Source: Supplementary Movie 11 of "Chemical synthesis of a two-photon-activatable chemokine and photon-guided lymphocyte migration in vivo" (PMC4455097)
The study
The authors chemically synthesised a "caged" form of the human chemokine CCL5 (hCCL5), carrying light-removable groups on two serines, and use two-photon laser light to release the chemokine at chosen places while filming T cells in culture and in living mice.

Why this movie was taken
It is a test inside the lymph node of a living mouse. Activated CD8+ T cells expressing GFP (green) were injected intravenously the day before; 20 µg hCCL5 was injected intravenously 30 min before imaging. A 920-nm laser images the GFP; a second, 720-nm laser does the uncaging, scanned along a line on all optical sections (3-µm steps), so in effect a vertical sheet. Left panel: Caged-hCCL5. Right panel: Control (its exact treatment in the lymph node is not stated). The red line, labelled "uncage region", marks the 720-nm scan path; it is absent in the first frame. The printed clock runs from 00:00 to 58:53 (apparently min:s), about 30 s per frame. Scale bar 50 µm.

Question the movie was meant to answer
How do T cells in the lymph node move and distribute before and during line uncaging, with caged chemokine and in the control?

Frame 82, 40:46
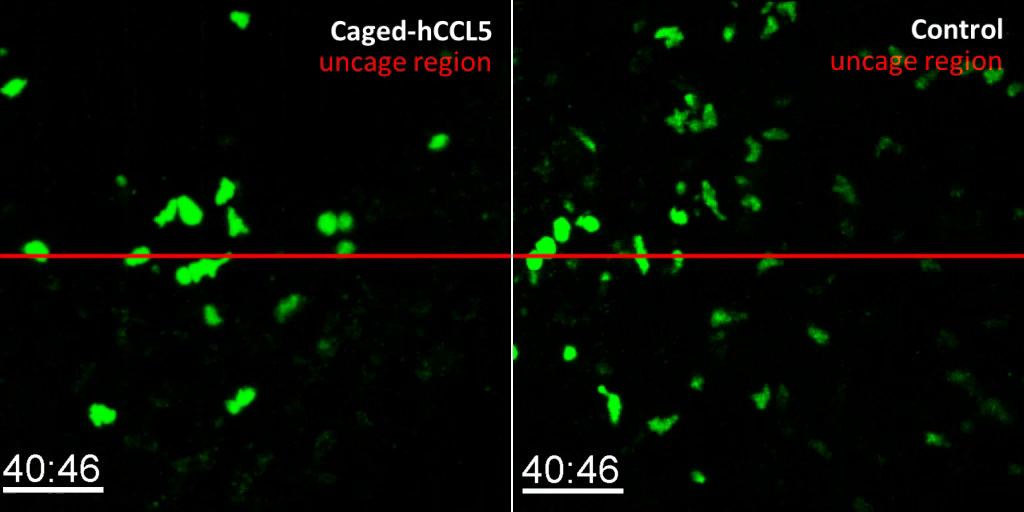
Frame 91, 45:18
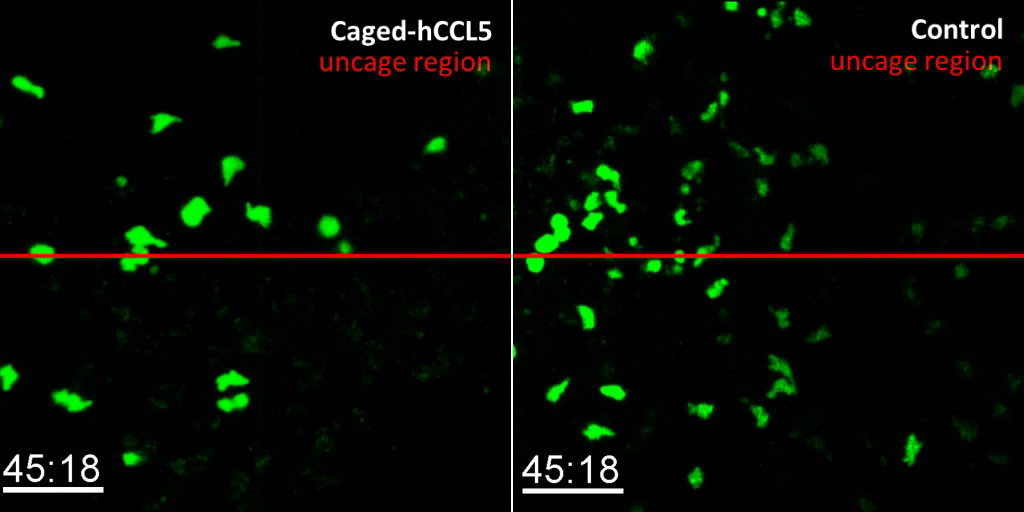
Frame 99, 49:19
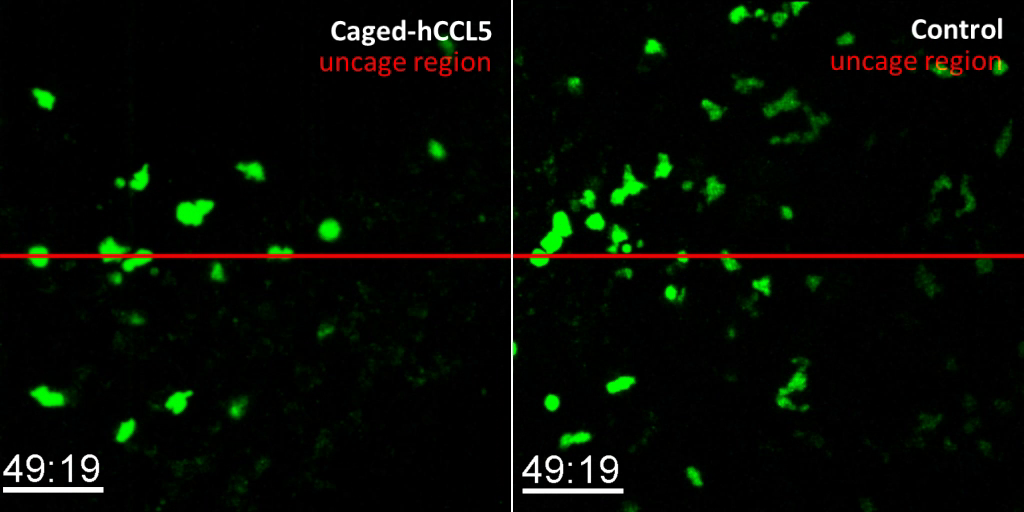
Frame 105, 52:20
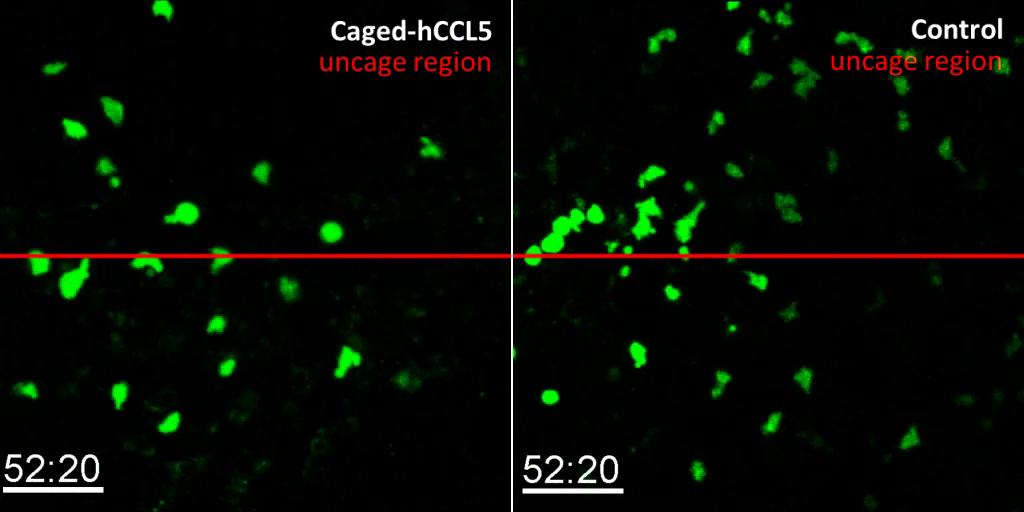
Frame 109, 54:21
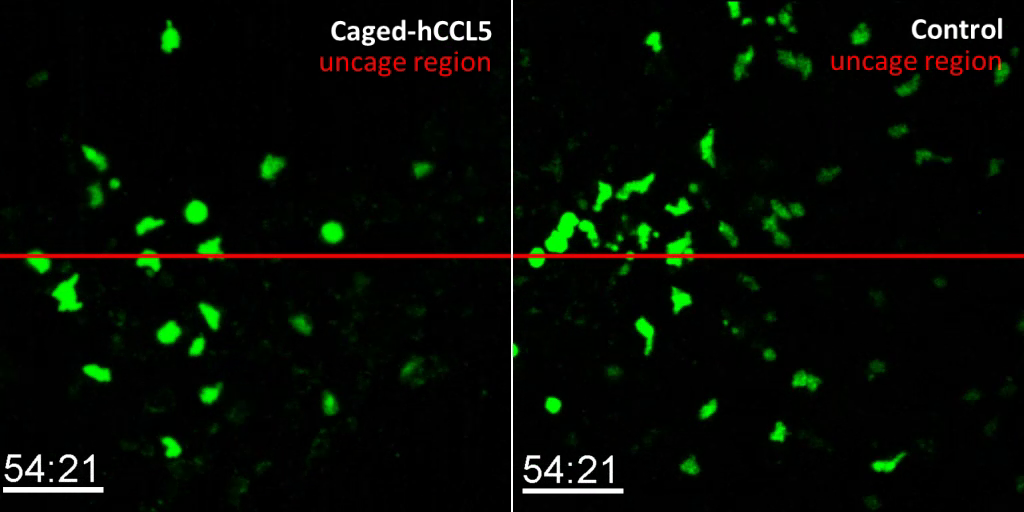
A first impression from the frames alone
Tiny stationary GFP-positive bodies become visible, and crawling cells linger at or curl over them. Seen: a body much smaller than a cell appears just below the line by 40:16 and stays fixed. At 51:50-55:22 the arched resident sits with its hollow side over this spot. A second small round body is visible from about 36:44 to the end, where a dim cell had been fading and showing specks at 33:13-35:14. Crawlers lie beside it at 49:19-52:20 and again at 58:53. Established: dying lymphocytes fragment, and phagocytes in the node take up the fragments. Inference: the bodies could be debris held in an unlabelled macrophage or dendritic cell, which would give the resident a fixed partner unrelated to CCL5. They could also be membrane shed by migrating cells, or tips of deeper cells.

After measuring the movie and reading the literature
Two small green bodies, possibly cell debris
Two small, still, green bodies do appear late in this lymph-node movie and may be ordinary debris of dead T cells, but their nature cannot be settled from the movie, and one of the two was visited by T cells no more often than random spots.

The question was whether two tiny green bodies in the caged-chemokine node are debris at which T cells linger. What decides it could not be run: there is no z-stack, death marker or phagocyte label. The test of visits was run and went mostly against lingering.

Both bodies are real (2 of 2). A, about 7 µm below the line, is 3.5-4.7 µm across and fades in over frames 77-81. B, about 37 µm above the line, reaches about 6 µm. It is older than reported: a speck lies at its place from frame 63, inside a dim multi-speck mass. Both shift with the background at frames 101-103, so they are fixed in the tissue.

Cells near A are also real. A cell lay within 6 µm of A in 34 of 40 frames (p = 0.04 against random points), and curled toward it briefly at frames 105-107. But A was noticed because of that cell, and an arched cell was there before A was visible. B had a cell near in 6 of 45 frames and control body C in 3 of 59, both at chance. B's first visitor did not clearly slow.

The bodies fit remnants of dead T cells: small, round, still, and for B born from a speckled mass. Neither was followed back to an intact cell. Caps of deeper cells remain possible.

Their gradual appearance may be axial drift. Lower-right speckle rises from before uncaging, and one still cell shrinks away. Against this, speckle in B's own region does not clearly rise, two of three still cells keep their size, and a speck beside B fades as B brightens. Drift is about an even bet.

Other panels are mixed. This movie's control has 12 small, near-static tracks, some possibly dim cells. Movies 10 and 12 have them in the caged panel only, and in Movie 12 only after uncaging began. One fixed body in Movie 10 from frame 3, and specks in Movie 12 by frame 20, precede uncaging. A contribution of the laser is not excluded.

Figure 4e, the text and supplement passages do not mention the bodies. Lymphocyte fragments in nodes are known (nearest paper), as are apoptotic bodies with approaching neighbours and drift.

Verdict: two real bodies, probably ordinary; lingering holds at one selected body only; nothing new is established.

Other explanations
Caps or tips of deeper whole cells (about 25%). For: a rounded cell grazed by the slab would look small and dim. Against: A holds at 40-70 px for about 20 frames and B plateaus at about 90-120 px, while still cells near the line are about 280-385 px.

Membrane or fragment shed by a crawler (about 10%). For: A emerges near the trailing side of the resident. Against: no thread or pinching-off seen at 30-s intervals.

Fragments made by the 720-nm laser (about 10-15%, overlapping the debris reading as its cause). For: A is about 7 µm from the line; control fragments gather near the line late; all 20 Movie 12 tracks begin after uncaging. Against: B is about 37 µm away; a fixed body exists from frame 3 in Movie 10 and specks before uncaging in Movie 12.

An effect specific to the caged chemokine. For: the caged panels of Movies 10 and 12 have the bodies and their controls do not. Against: Movie 11's control has 12 such tracks against 3 (two bodies) in the caged panel, though two or three of the control ones are large and dim enough to be cells. Not excluded for the other movies; unnecessary here (about 5%).

Bodies attract or retain T cells (about 6%). For: A, 34 of 40 frames, p = 0.04. Against: A was selected; arched cell there before A; B and C at chance; B's first visitor moved at 3-12 µm/min beside it, within the range before arrival (1-16), so no clear slowing.

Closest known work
Nearest: PMC7614509 (passages opened): intravital imaging of mouse lymph node, with fragments of dying B cells and stationary macrophages that capture them. Same: small fluorescent lymphocyte fragments in a living node. Different: germinal-centre B cells, labelled macrophages, and fragments that move; here CD8+ T cells, no phagocyte label, fixed bodies.

PMC10948145 (passages opened): neutrophils imaged undergoing apoptosis in mouse node, with neighbouring cells coming nearer to one. Same: apoptotic bodies and bystander approach in a node. Different: apoptosis annotated there; here neither death nor preferential approach is shown.

PMC4334969 (passages opened): drift is a major problem in live tissue; near-immobile autofluorescent particles measure it. Same: static particles as drift guide. Different: track correction, not late-appearing bodies.

Left as new: nothing established. Only an untested idea, from one body, that a fixed remnant could hold a T cell.

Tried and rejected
- Repeated frames: none; every consecutive difference is at least 1.8.
- Noise or compression: rejected; both bodies hold position for tens of frames.
- Saturation: bright cells clip, A and B (smoothed) do not.
- A after f102: the first tracker failed where a cell touches it; a masked search recovered it except at f114-115, covered by a cell. Size values for A at f88 and from f105 are the neighbouring cell and were discarded.
- First and late steps of the visitor tracks (28.8 and 24.4 µm/min; visitor 1 after about f105) are track starts or possible identity swaps and were not used.
- Preference for the bodies: not supported at B or C; weak and selected at A.
- My first version said the bodies do not depend on CCL5 and that the whole caged panel brightens; the counts above do not allow either, so both are withdrawn.
- Tool calls are used up, so no further test could be run.

